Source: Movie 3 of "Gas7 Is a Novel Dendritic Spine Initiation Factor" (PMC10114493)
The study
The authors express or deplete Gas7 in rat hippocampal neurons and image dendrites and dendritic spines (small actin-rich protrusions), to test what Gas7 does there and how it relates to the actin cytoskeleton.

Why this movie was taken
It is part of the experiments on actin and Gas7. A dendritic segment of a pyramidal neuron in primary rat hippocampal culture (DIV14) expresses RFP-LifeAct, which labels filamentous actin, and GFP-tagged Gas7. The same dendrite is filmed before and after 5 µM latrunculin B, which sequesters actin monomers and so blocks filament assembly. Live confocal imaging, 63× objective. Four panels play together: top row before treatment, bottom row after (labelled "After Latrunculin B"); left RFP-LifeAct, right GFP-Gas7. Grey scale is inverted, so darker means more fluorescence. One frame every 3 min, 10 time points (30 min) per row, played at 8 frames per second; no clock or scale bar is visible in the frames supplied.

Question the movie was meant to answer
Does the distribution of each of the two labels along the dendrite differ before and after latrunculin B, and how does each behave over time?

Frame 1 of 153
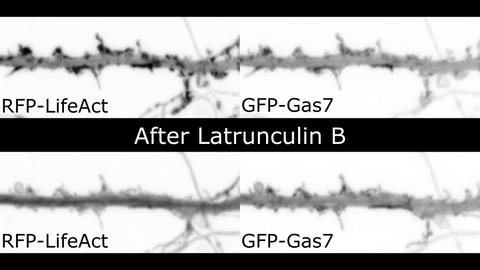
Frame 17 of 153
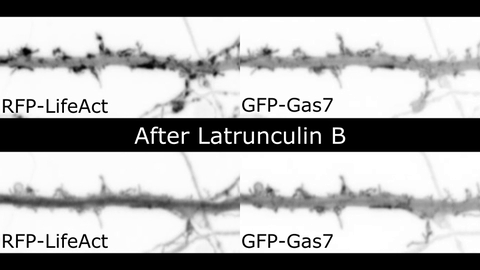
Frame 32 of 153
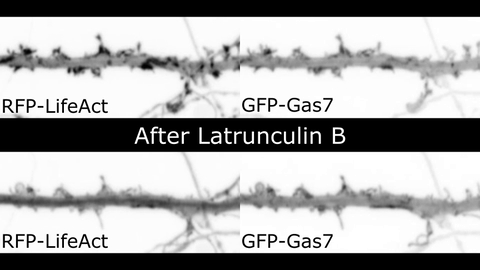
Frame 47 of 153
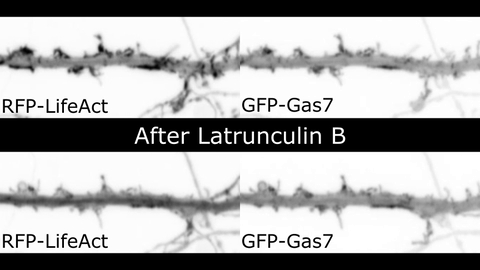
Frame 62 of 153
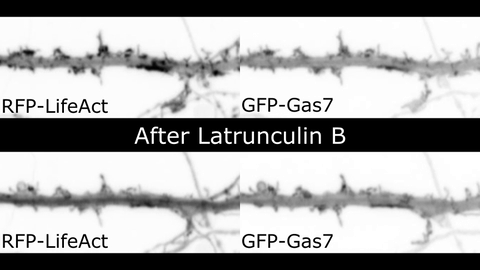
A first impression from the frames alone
LifeAct gathers again in latrunculin at sites where Gas7 had stayed. Seen: at the first post-drug time point LifeAct is mostly diffuse in the shaft. It then becomes patchy at particular spines, shaft spots and the membrane edge while Gas7 at those sites barely changes. The notes give the distal spine head as about 0.8 rising to about 1.2 times shaft signal. Known: latrunculin B sequesters monomers and can lose activity in medium. Inference: retained Gas7 may mark or protect sites where filaments re-form, so Gas7 would act upstream of actin placement and not only follow it. Loss of drug potency or probe re-entry could give the same LifeAct rise without any role for Gas7.

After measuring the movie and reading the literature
Actin label partly returns during drug treatment
In one drug-treated dendrite the actin label, first spread out, gathers again at a few spots; 9 of the 13 newly appearing spots lie near earlier actin spots but only 4 of 13 near spots of the protein Gas7, so the movie gives no good evidence that Gas7 brings the actin back.

The tests that would settle a role for Gas7 (depletion with the same drug, a cell fill, phalloidin, fresh drug, more dendrites) cannot be run on this movie, and the tests I could run mostly came out against it.

Latrunculin B traps actin monomers. In this single dendrite LifeAct is diffuse at the first post-drug point and then gathers at several places. With shared drift corrected, the distal spine head rises from 0.75 to 1.11 times shaft, the lower bump from 0.81 to 1.10 and a shaft spot from 1.05 to 1.20. Gas7 is flat on average and changes by less than 10% at 31 of 38 sites. Those named rises are real.

They were picked because they rose, however. Counting all sites, LifeAct gained more than 0.05 at 20 of 38 former actin spots and 21 of 34 Gas7 spots, but also at 89 of 182 positions away from both (p=0.72 and 0.19). Twelve of the 38 former spots fell. Fine texture did not increase. Much of the change is therefore a broad rise along edges and protrusions, which probe re-entry or shape change could give.

Location does carry some information. Of 13 LifeAct spots that newly appear, 9 lie near pre-drug actin spots, against about 4 by chance, and 4 near Gas7 spots, which is chance. Sites rich in Gas7 recover the same fraction of what they lost as sites poor in it, and Gas7 changes do not lead LifeAct gains. In favour of Gas7, gain correlates with early Gas7 given starting LifeAct (0.56), but pre-drug LifeAct does equally well (0.55), neither survives the other (0.29 and 0.26, intervals crossing zero), and the undrugged row gives 0.41. Sites with both labels gain more often than actin-only sites (12/24 v 3/14), not significantly (p=0.10).

So the redistribution is seen; filament regrowth and fading drug action are inferred; an upstream role for Gas7 is not supported, though one dendrite cannot exclude it.

The paper already states that LifeAct clusters recover and plots it for six cells in Fig. 5F, about 0.25 to about 0.5, and its Discussion proposes Gas7 scaffolds for actin assembly. I found no site-by-site comparison there. The nearest outside paper shows actin returning after latrunculin A washout at curved sites organised by the F-BAR protein FBP17. What is left as new is a weak negative comparison in one dendrite.

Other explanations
Rivals may act together, so the probabilities need not sum to 1.

1. Retained Gas7 marks or protects the sites (first reader), about 0.1.
Against: only 4 of 13 newly appearing LifeAct spots are near Gas7 spots, the chance number. Gas7 spots do not gain more often than placebo (21/34 v 89/182, p=0.19). Fraction recovered is equal in Gas7-poor, middle and rich thirds (0.22/0.19/0.19, 28 sites; rho -0.11, p=0.59). Gas7 change does not lead LifeAct gain (rho -0.23, p=0.16). The undrugged row gives 0.41 on the same statistic. A Gas7-poor spine regained LifeAct, 0.21 to 0.36 at Gas7/shaft 0.31.
For: gain given starting LifeAct correlates with Gas7 (partial 0.56, 0.28 to 0.74; with pre-drug LifeAct included 0.29, -0.03 to 0.54). The Gas7-rich third gains a median 0.12 against 0.05 and 0.04. Sites with both labels gain above 0.1 in 12 of 24 against 3 of 14 for LifeAct only (p=0.10).

2. Shape, movement or focus changes, about 0.35 as a contributor.
For: LifeAct gain and Gas7 change covary; drift; broad placebo rise.
Against: at the spine head LifeAct rises 61% raw while Gas7 falls 10%.

3. Soluble LifeAct re-entering edges and spines, about 0.25.
For: the broad placebo rise, 16% more total LifeAct, no fill or phalloidin.
Against: the spine head and bump exceed shaft intensity.

4. Bleed-through of GFP, about 0.03. LifeAct is diffuse when Gas7 spots are already present.

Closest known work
PMC10114493 (source, opened): reports the LifeAct recovery and Gas7 retention in this experiment. What is left is only the comparison of sites, which came out against Gas7.
PMC12864879 (opened by passages), nearest outside paper: in U2OS cells, Lifeact-labelled actin recovers after latrunculin A washout preferentially at high-curvature sites, and the curvature-FBP17 cascade recruits N-WASP without needing Arp2/3 actin assembly. Same: an F-BAR protein guiding where actin returns. Differs: cell type, protein, washout, engineered curvature and inhibitor tests.
PMC10132759 (opened by passages): GAS7 assembly regulated by WASP/N-WASP; no latrunculin hit.
PMC6802115 (opened by passages): GAS7b with F-actin, N-WASP and Arp3 at phagocytic cups; no latrunculin hit.
PMC4514647 (opened by passages): latrunculin B then drug removal in hippocampal neurons, spine shape only.

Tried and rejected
First registration locked onto panel text and was replaced. Pixelwise gain against Gas7: rho 0.05; high-pass gain against Gas7 0.16 (shift-null 97.5th percentile 0.09), against pre-drug LifeAct 0.24 (null 0.12). First site script failed on syntax, rerun as a check. Lag test: no lead for either label. My earlier wording that LifeAct returns at many former sites is withdrawn: placebo positions rise nearly as often. Raw recovered fraction 0.48 (18 sites) and shaft-normalised 0.19 (28 sites) differ, so the size of recovery depends on normalisation. Gas7-poor crossing axon 0.18 to 0.21 and right process 0.85 to 0.89 show little gain, but are different structures and weak controls. A literature search for loss of latrunculin B activity found no usable test.

